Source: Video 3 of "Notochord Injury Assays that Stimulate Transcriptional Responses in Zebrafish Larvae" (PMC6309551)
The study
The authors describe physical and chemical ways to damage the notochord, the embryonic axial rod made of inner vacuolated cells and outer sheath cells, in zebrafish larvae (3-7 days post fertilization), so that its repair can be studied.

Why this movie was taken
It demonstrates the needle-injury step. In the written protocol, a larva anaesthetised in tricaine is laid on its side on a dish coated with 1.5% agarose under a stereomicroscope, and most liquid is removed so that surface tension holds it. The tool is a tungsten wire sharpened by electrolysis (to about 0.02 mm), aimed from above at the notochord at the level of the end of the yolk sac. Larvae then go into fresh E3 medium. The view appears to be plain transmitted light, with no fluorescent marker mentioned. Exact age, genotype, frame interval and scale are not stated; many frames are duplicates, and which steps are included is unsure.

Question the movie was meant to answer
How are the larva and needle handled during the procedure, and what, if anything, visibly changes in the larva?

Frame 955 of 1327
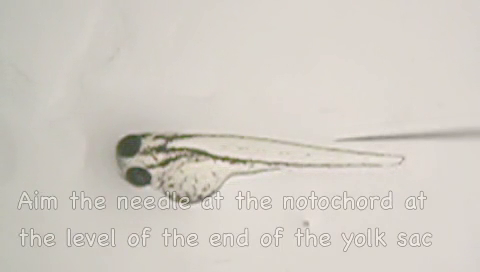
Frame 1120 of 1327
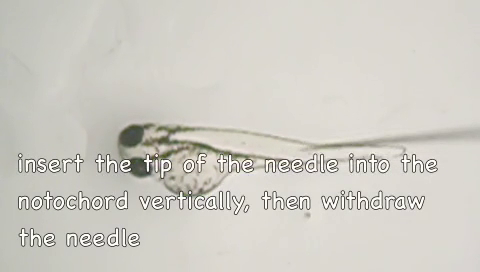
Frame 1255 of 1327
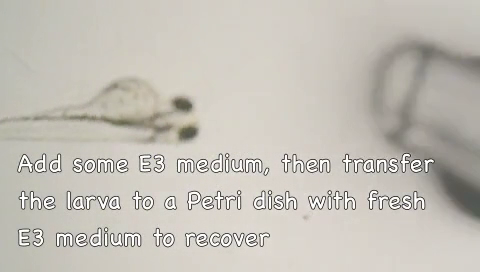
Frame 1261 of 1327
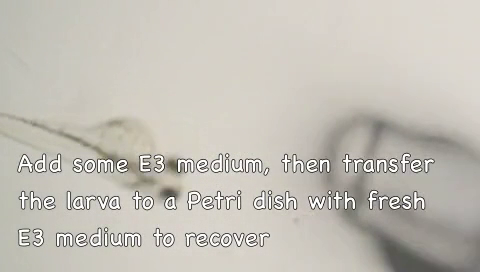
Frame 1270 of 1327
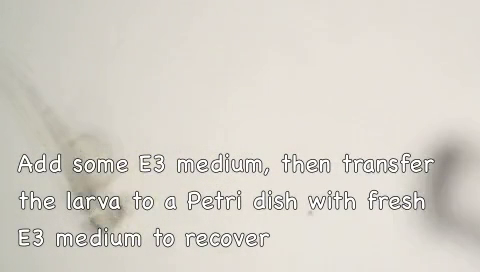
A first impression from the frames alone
A local kink toward the back outlasts both the needle and the liquid film. Seen in frames: the dorsal outline is nearly straight at this level up to about frame 1025. By 1063-1100 both dorsal and ventral outlines change direction there, so the whole trunk is angled rather than just dented. Earlier notes measure about 10 degrees, persisting while the tip lifts, and about 12-13 degrees at the same level at frames 1207-1219, while added medium swings the body. Known from other work: vacuolated cells under pressure in a tough sheath stiffen the axis. Inference: a pierced sheath that lost pressure could act as a hinge. A cut at about 1195-1204 hides any handling before refloating, flow may load the tail, and no extruded cells are resolved.

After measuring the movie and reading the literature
Needle wound leaves a kink in larval trunk
In the one filmed fish larva, needling the trunk at the notochord makes the body bend by about 10 degrees toward the back close to that spot, and a similar bend is seen with the needle lifted off and in two frames after floating, but the film cannot show whether a loss of notochord pressure is the cause.

Two decisive tests are missing: the larva whole and at rest in still liquid, and an equally hard press that does not pierce. What follows is one larva.

A larval fish stays straight largely because its notochord is a pressurised rod, with swollen cells held in a tough sheath (source paper). The movie appears to show the trunk as that rod is needled.

In 9 of 9 frames before contact the trunk is almost straight at this level: dorsal outline 1-2 degrees, ventral stripe 4. With the needle on the trunk at frame 1048 the stripe reads 4.7. Two sampled frames later it reads 13.6, and at 1090, with the tip clear of the body, 16.6; the dorsal outline reads 12.3. The bend is local. So a kink is real, starts at needling and does not need the needle to hold it.

'Outlasts' is too strong. The needle returns and by 1156 the trunk is bent about 16 degrees the other way. The kink after final withdrawal has re-formed: 10-14 degrees in 5 of 5 film frames, but as an S-shape whose dorsal and ventral peaks do not coincide. A dissolve then joins two postures. In added medium, 2 of 2 frames show 9-13 degrees, while the larva swings. Four later frames give 7-8 degrees on the stripe and only 2-5 on the outline. Throughout, the kink lies 1-40 pixels behind the first needle point, at most 14% of body length.

The best explanation is a local loss of axial support. Before injury the same larva, bent by forceps, arched smoothly and straightened. The paper's Fig 1C adds one larva: at 0 hpi, with a dark notochord wound, the notochord turns dorsally there by roughly 5-7 degrees by eye, while the control and the 24 hpi image are nearly straight. Film adhesion could hold every earlier posture, and flow could load the tail later; together they remain a serious rival. Loss of pressure is untested: muscle is disturbed in Fig 1C too, and no breach is resolved in the movie.

The paper names a small bulge at about 5 minutes as the sign of success and says nothing of a kink. The companion eLife paper already proposes that the wound loses turgor and is plugged by sheath cells, and local vacuole loss is known to bend the spine as vertebrae grow. What is left is an unremarked, immediate and largely expected effect.

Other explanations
1. Held posture: needle pushed the trunk, film adhesion kept it (25%). For: little liquid, menisci at 1051 and 1162-1171, bend reversed by handling, posture changed across the 1195-1204 dissolve. Against: ~9-13 deg in medium at 1216-1219; small same-direction angle in Fig 1C. It could explain 1054-1207 alone.
2. Flow loading at 1216-1219 (about 35% that it makes most of that angle; explains only those frames). For: swinging body, blurred tail, smaller later values. Against: the bend is concentrated near the needled level.
3. Muscle, skin or cord damage, or local contraction, without notochord failure (10%). For: disturbed myotome above the wound in Fig 1C. Not separable here.
4. Roll, focus or needle shadow (under 5%). Against: both outlines agree at 1054 and 1090, tip clear at 1090, steady baseline. Roll may contribute to the S-shape at 1180-1192.

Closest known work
Nearest: PMC5811212 (Lopez-Baez 2018; opened, passages read; figures not viewed). Same needle injury; cell-free gap at 0 hpi; a wt1b+ stopper 'possibly to prevent further loss of notochord turgor pressure and maintain notochord integrity'; later abnormal vertebrae. No immediate trunk angle in the passages read. What is left as new is only the immediate visible bend of the trunk.
PMC7012607 (opened, passages): local vacuole fragmentation bends notochord and spine there; same link, but genetic and as vertebrae grow.
PMC8327291 (opened, passages): notochord ablation and elongation in embryos; no acute kink found.
PMC7988777 (opened, passages): says needle wounds collapse vacuolated cells; no acute bend found.
Garcia 2017 (caveolae) known only through citations; not opened.

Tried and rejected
First automatic traces jumped between outlines and along the needle; replaced by guided traces checked by overlay. Dorsal readings with the needle alongside (1000-1024, 1066, 1102) were not used. The slope at 1156 crashed in a check and was rerun in a check. The 1x forceps trace is unreliable (failed at 277), so that comparison is visual. Late frames 1243-1297 were tried as a still-liquid test; the tail leaves the field. The dark lens at 1162-1171 was considered as extruded tissue; it is large and gone by 1177, so liquid. My earlier figure for position (within 10-27 px) was too kind: the eye-referenced check gives 1-40 px. Eight literature searches found no acute needle kink; title/abstract absence is weak evidence.

